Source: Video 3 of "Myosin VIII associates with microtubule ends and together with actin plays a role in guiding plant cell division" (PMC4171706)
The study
The authors use genetics and live imaging in the moss Physcomitrella patens, and in tobacco BY-2 cells, to ask whether class VIII myosins (motors that move on actin) and actin take part in plant cell division. Plant cells divide using a microtubule-based structure, the phragmoplast, where the new cell plate is built.

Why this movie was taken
To follow the myosin in a protonemal cell dividing to form a side branch. The line lacks all five myosin VIII genes and expresses Myo8A fused to three GFPs, plus mCherry-tubulin to show microtubules and stage division. No drug treatment is mentioned. Panels, left to right: Myo8A-GFP (grey), mCherry-Tub (grey), merge (Myo8A green, tubulin red). Large globular bodies are autofluorescent chloroplasts. Spinning disc confocal, maximum projections of z-stacks, one per minute; printed clock 0 to 39 min. The printed scale bar reads 5 µm, but the caption says 10 µm, so the scale is uncertain.

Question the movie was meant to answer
Where is Myo8A-GFP in a branching cell over time, relative to the microtubules and the cell edge?

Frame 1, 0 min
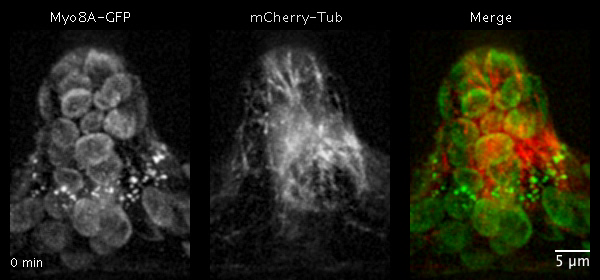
A side branch is bulging from a moss protonemal cell, and the cell is preparing to divide and wall the branch off from its parent. In plant cells, a microtubule spindle separates the chromosomes, then the phragmoplast guides vesicles to a cell plate that grows outward to meet the parental wall. Many plant cells mark that meeting site in advance with a preprophase band of microtubules, but moss protonemata are known to divide without one, so something else must help guide the plate. Myosin VIII, moving on actin, is the candidate here. Myo8A-GFP is the only myosin VIII in this cell, so its position can be compared with the microtubules throughout division.

The cell has not yet built a recognisable spindle or phragmoplast. Microtubules fan into the branch tip and form a dense meshwork lower down, probably around the nucleus, which is unlabelled; this suggests interphase or very early mitosis. Myo8A is already concentrated in bright puncta across the branch base, reaching both flanks, while the large rounded bodies in its channel are autofluorescent chloroplasts. In projection, these puncta could be a cortical belt around the neck, possibly the future division site, or partly internal clusters; only the later plate position can test that.

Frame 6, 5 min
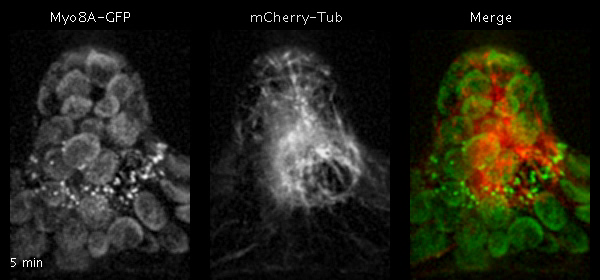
The cell is reorganising its microtubules but has not yet built a spindle. Over these five minutes the meshwork at the branch base opens into a basket of curved bundles around a rounded, tubulin-poor and chloroplast-free space on one side. This space may be the nucleus, which excludes tubulin while its envelope is intact. A perinuclear cage like this would fit a cell approaching mitosis, but without a DNA or envelope marker, a vacuole remains possible. Microtubules in the tip rearrange from minute to minute, while long, faint ones now extend from the basket into the parent cell, consistent with ongoing growth and shrinkage.

Myo8A behaves differently: its puncta shuffle locally, yet the population stays across the branch base and on both flanks even as chloroplasts shift around it. This persistence suggests local retention, perhaps by cortical actin or membrane. Puncta also overlie the clear space, but the projection cannot tell whether they lie inside it or on the cortex above or below.

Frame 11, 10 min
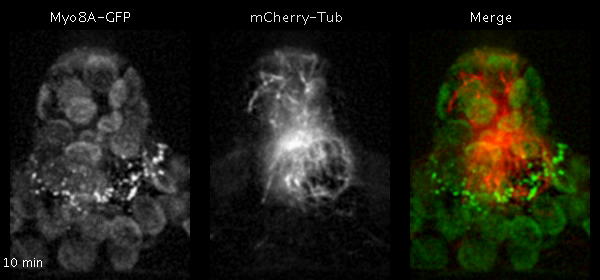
The cell is gathering its microtubules into the branch neck, as expected on approach to mitosis, but it still has no bipolar spindle. The uneven basket becomes a rounder, sharply outlined cage by 9–10 min, with bundles curving over its surface and the densest microtubules on its tipward and inner sides. Meanwhile, the long, faint microtubules in the parent cell largely disappear, and those in the branch tip thin out to a few distinct bundles. Probably tubulin is being redistributed as dynamics and nucleation shift toward the neck, though bundles leaving the imaged depth could contribute. A complete cage would fit a nucleus in prophase with its envelope still intact. However, much of the dense tubulin lies beside the cage rather than around it, so the clear space could still be a vacuole, with the nucleus next to it.

Myo8A does not follow this redistribution. Its puncta jostle and clump, but still form an arc from flank to flank, crossing the cage in projection rather than outlining it. This favours anchoring independent of the reorganising microtubules, such as at the cortex, although depth remains unresolved.

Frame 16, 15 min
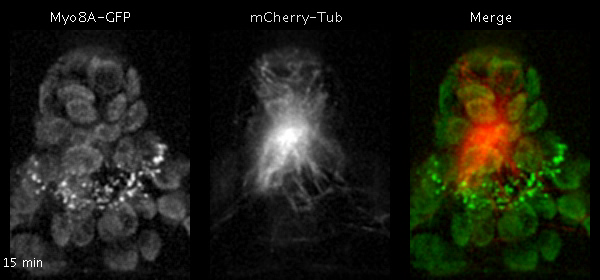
The cell dismantles the round microtubule cage and concentrates its microtubules beside it, probably beginning spindle assembly. At 11–13 min two dense foci lie along the branch axis next to the cage: a stronger one on the tipward side and a smaller one toward the parent cell. By 14–15 min the parent-side focus has spread into bundles, the tipward one dominates, and straighter bundles splay from it across the former cage. In moss protonemata, microtubules around the nuclear envelope are known to supply the early spindle (PMC5371999), and a microtubule cap forms on the nucleus's tipward side in prophase (PMC9072379). The tipward focus fits such a cap, and the brief second focus hints at two poles, although no bipolar spindle is resolved. The clear space loses tubulin rather than filling with it, so envelope breakdown cannot be read from it. It could be a vacuole with the nucleus beside it, between the foci, or a nucleus whose cage is opening. Long microtubules also reappear in the parent cell.

Myo8A does not gather at the tipward focus. Its central puncta loosen and rearrange, yet the arc still joins both flanks, and the splayed bundles now reach or cross it in projection. Its position therefore outlasts a second microtubule reorganisation, further favouring independent, probably cortical, anchoring, though microtubule contact remains possible.

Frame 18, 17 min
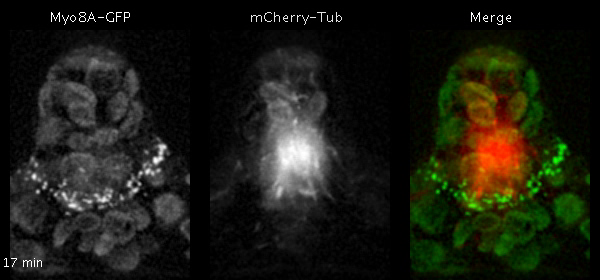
The cell is now assembling what is probably its mitotic spindle. The tipward microtubule focus and its splayed bundles become a compact barrel of roughly parallel bundles along the branch axis by 17 min, while microtubules in the tip and parent cell largely fade. This loss fits tubulin being drawn into a spindle, and suggests prometaphase, with the nuclear envelope probably already broken down. Chromosomes are unlabelled, so metaphase cannot be assigned. The barrel forms mainly beside the former clear space, overlapping only its edge. Either the clear space was largely vacuole and the chromosomes lay next to it, or the nucleus moved toward the middle of the neck as the spindle formed.

Myo8A puncta stay out of the dense spindle. The scattered central puncta condense into a narrower arc skirting its parent-side end, while those on the flanks hold their places beside the spindle's middle. A cortical belt seen obliquely, with mainly its near side imaged, could produce this curve, but some central puncta may instead associate with the spindle end. Whether the arc marks the division site still awaits the plate.

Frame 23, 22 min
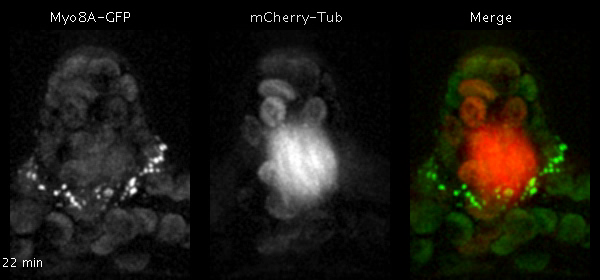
The cell enlarges its spindle into a broad, dense array that fills much of the branch neck. The barrel widens by roughly a fifth while its length barely changes, parallel bundles multiply and thicken, most clearly from 19 min, and the last long microtubules in the parent cell fade. This is consistent with continued nucleation within the spindle drawing on the tubulin pool, and fits maturation toward metaphase. No tubulin-poor midline or separating halves show that anaphase has begun, but unlabelled chromosomes leave the exact stage open. By 22 min the bundles tilt slightly off the branch axis, so spindle orientation is not rigidly fixed.

Myo8A on the flanks keeps its position as the spindle widens toward it, supporting anchoring outside the spindle. A second, much fainter Myo8A signal now fills the spindle: from about 18 min a smooth haze follows the spindle outline at about twice the level just outside it. This suggests weak association with spindle microtubules, as seen on spindles of moss apical cells in this study, although overlapping chloroplast fluorescence or bleed-through could add to it. The central arc thins into separate clusters, a few of them overlapping the spindle's parent-side end. They could lie on the overlying cortex or touch spindle microtubules. Some puncta may have dispersed or left the imaged depth, with bleaching contributing.

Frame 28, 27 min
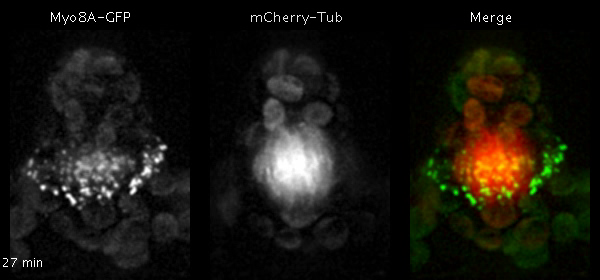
The cell is probably passing through anaphase into early phragmoplast formation, and Myo8A concentrates at the middle of the microtubule array. At 23 min the spindle resolves into thick parallel bundles, and at 24–25 min the array is slimmer than before. By 27 min it has shortened by about a fifth, mainly by drawing back on the tipward side, and tubulin is brightest across the middle and fainter toward both ends. This is expected when polar microtubules shorten and midzone ones persist or multiply. Chromosome separation is unseen, so anaphase timing is inferred.

The faint Myo8A haze on the spindle sharpens over the midzone from 23–24 min while staying weak toward the tipward pole. It becomes a grainy band at 25 min and resolves into many puncta by 26–27. This redistribution takes just a few minutes. The flank puncta and parent-side arc remain, so the midzone population probably comes largely from the spindle-associated or dispersed pool, perhaps on vesicles or actin, rather than by emptying the cortex. The band lies between the flanks, and puncta now fill much of the space down to the arc, consistent with a disc inside an obliquely viewed cortical ring. This strengthens the division-site idea, but no cell plate is visible yet.

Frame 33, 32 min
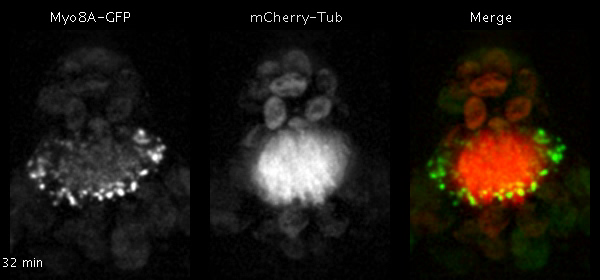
The cell is probably now expanding its phragmoplast outward toward the parental wall. From 27 to 32 min the microtubule array widens by about 40% with little change in length, and so becomes wider than it is long, with a blunter parent-side end and more even density. This fits new microtubules being added at the rim as the structure grows. Growth is lopsided: both edges advance toward the flank Myo8A, but one covers roughly twice the distance of the other. No tubulin-poor midline marks the cell plate, perhaps because the array is tilted.

Myo8A in the midzone changes quickly: its bright puncta thin out from 28 min and have mostly given way to a fine haze across the array by 32. Cortical puncta stay bright, so bleaching alone cannot explain this. The clusters may disperse over a growing plate, or some may move to the rim, but one-minute sampling cannot track them. The flank and parent-side puncta now trace much of an ellipse around the phragmoplast, strengthening the reading of a cortical ring marking the division site. The parent-side puncta overlapping its edge could be early contact or just projection.

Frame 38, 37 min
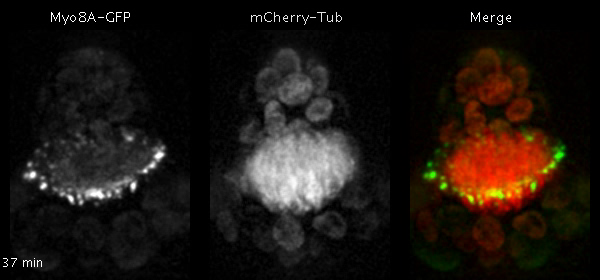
The cell keeps widening its phragmoplast toward the Myo8A belt, by about another fifth, with both edges still advancing. By 37 min the leading edge has almost met its flank puncta, while the other still has a gap, so expansion is uneven and not yet complete. A few faint microtubules cross that gap from about 34 min; at 35 min a thin one runs from the lagging edge out to the flank Myo8A. These are probably peripheral microtubules growing toward the cortex or being drawn into the phragmoplast, and would be a candidate link between its rim and myosin-bearing cortex, perhaps along unlabelled actin. Tubulin in the main array becomes dimmer and more coarsely bundled, perhaps as microtubules are lost behind the growing rim, although no hollow centre appears and bleaching could contribute.

Cortical Myo8A tightens: loose flank clusters thin toward a single row, and the parent-side puncta form a more continuous arc, densest where it overlaps the phragmoplast. Microtubules project clearly beyond this arc, as expected if it marks the near edge of a tilted division plane with microtubules on both sides. Meanwhile the internal haze fades, through dispersal, bleaching or movement to the rim. The phragmoplast is growing into the region Myo8A occupied beforehand, strengthening the division-site reading, though not showing that Myo8A guides it.

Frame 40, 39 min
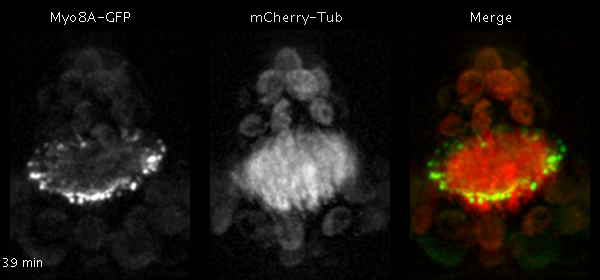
The cell brings its phragmoplast up against the Myo8A belt along much of the near rim, but the movie ends before division is visibly complete. Between 37 and 39 min the parent-side Myo8A puncta resolve into a narrow, nearly continuous line with discrete dots along its outer side. The line may be Myo8A at the phragmoplast or plate edge and the dots the cortical population, so the two may be converging, although clustering of cortical puncta alone could look similar. One flank cluster broadens inward to touch the microtubules. At the other flank a narrow gap still separates the dense array from the Myo8A, but a faint taper of microtubules now spans it and overlaps the puncta, so the rim may be closing there too. Tubulin becomes patchier and dimmer tipward, possibly through early disassembly, but no cleared centre or finished plate appears.

Fainter tipward puncta nearly close the ellipse, as expected for a cortical ring seen obliquely. Myo8A thus occupies the future division site before the spindle forms, concentrates at the midzone late in mitosis, and remains where the phragmoplast arrives. This fits a role in guidance, probably along actin, but actin is unlabelled and localisation alone cannot prove it.

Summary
The moss cell divides across the neck of a side branch, building its phragmoplast within a region that Myo8A already occupies. At 0 min Myo8A puncta lie across the branch base and on both flanks. Microtubules form a cage around a clear space by 10 min, possibly the nucleus or a vacuole. Two foci appear beside it at 11–13 min, and the tipward one dominates by 15 min. They become a probable spindle by 17 min, which is broad and dense by 22 min. Flank Myo8A stays in place throughout, which suggests anchoring outside these arrays, probably at the cortex.

A second, faint Myo8A signal fills the spindle from about 18 min. It concentrates over the midzone from 23–24 min, is punctate by 26–27 min, and is mostly a fine haze by 32 min. The array, now probably a phragmoplast, widens unevenly. By 39 min it overlaps the parent-side Myo8A and touches one flank, while at the other only faint microtubules span a narrow gap. Myo8A may help guide this growth along actin, but actin is unlabelled, and the movie ends before a finished plate is visible.

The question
The movie answers partly: clearly for Myo8A relative to microtubules over time, less so for its relation to the cell edge. Myo8A lies across the branch base before the spindle forms (0–10 min) and flanks the spindle, with a faint haze over the spindle itself and some puncta overlapping its parent-side end in projection (18–22 min). It concentrates at the midzone at 24–27 min while persisting on the flanks. At 32 min its puncta trace much of an ellipse around the phragmoplast, and at 39 min nearly all of it, with a bright line where the near rim arrives. This fits a cortical ring at the division site, seen obliquely. Projections, and the lack of membrane and plate markers, leave cortical position and true contact unproven.

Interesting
1. The spindle probably grows from two unequal microtubule foci (11–15 min), the stronger on the tipward side. A tipward cap on the nucleus is known in moss prophase (PMC9072379); whether the weaker, short-lived focus becomes the other pole is open. Confidence is moderate for the foci and low for their function. Imaging gamma-tubulin with DNA and nuclear envelope markers, then ablating one focus, would test it and settle what the clear space is.

2. Myo8A may form two pools: a stable belt and a spindle pool that shifts to the midzone within minutes. By 39 min, a line with dots along its outer side suggests that they meet. Confidence is moderate for two pools and low for convergence. Photoconverting each pool separately, with plate and membrane markers and faster z-stacks, would show whether they mix; actin depolymerisation would test what holds each.

3. The phragmoplast nears one flank before the other: both edges advance, but one goes roughly twice as far between 27 and 32 min. Faint microtubules then cross the remaining gap to the Myo8A (34–39 min). An off-centre start, or uneven actin-based pulling on such peripheral microtubules, could explain this. Confidence is moderate for the asymmetry and low for the cause. Tracking both edges in 3D with labelled actin, then cutting the belt on one side, would test it.

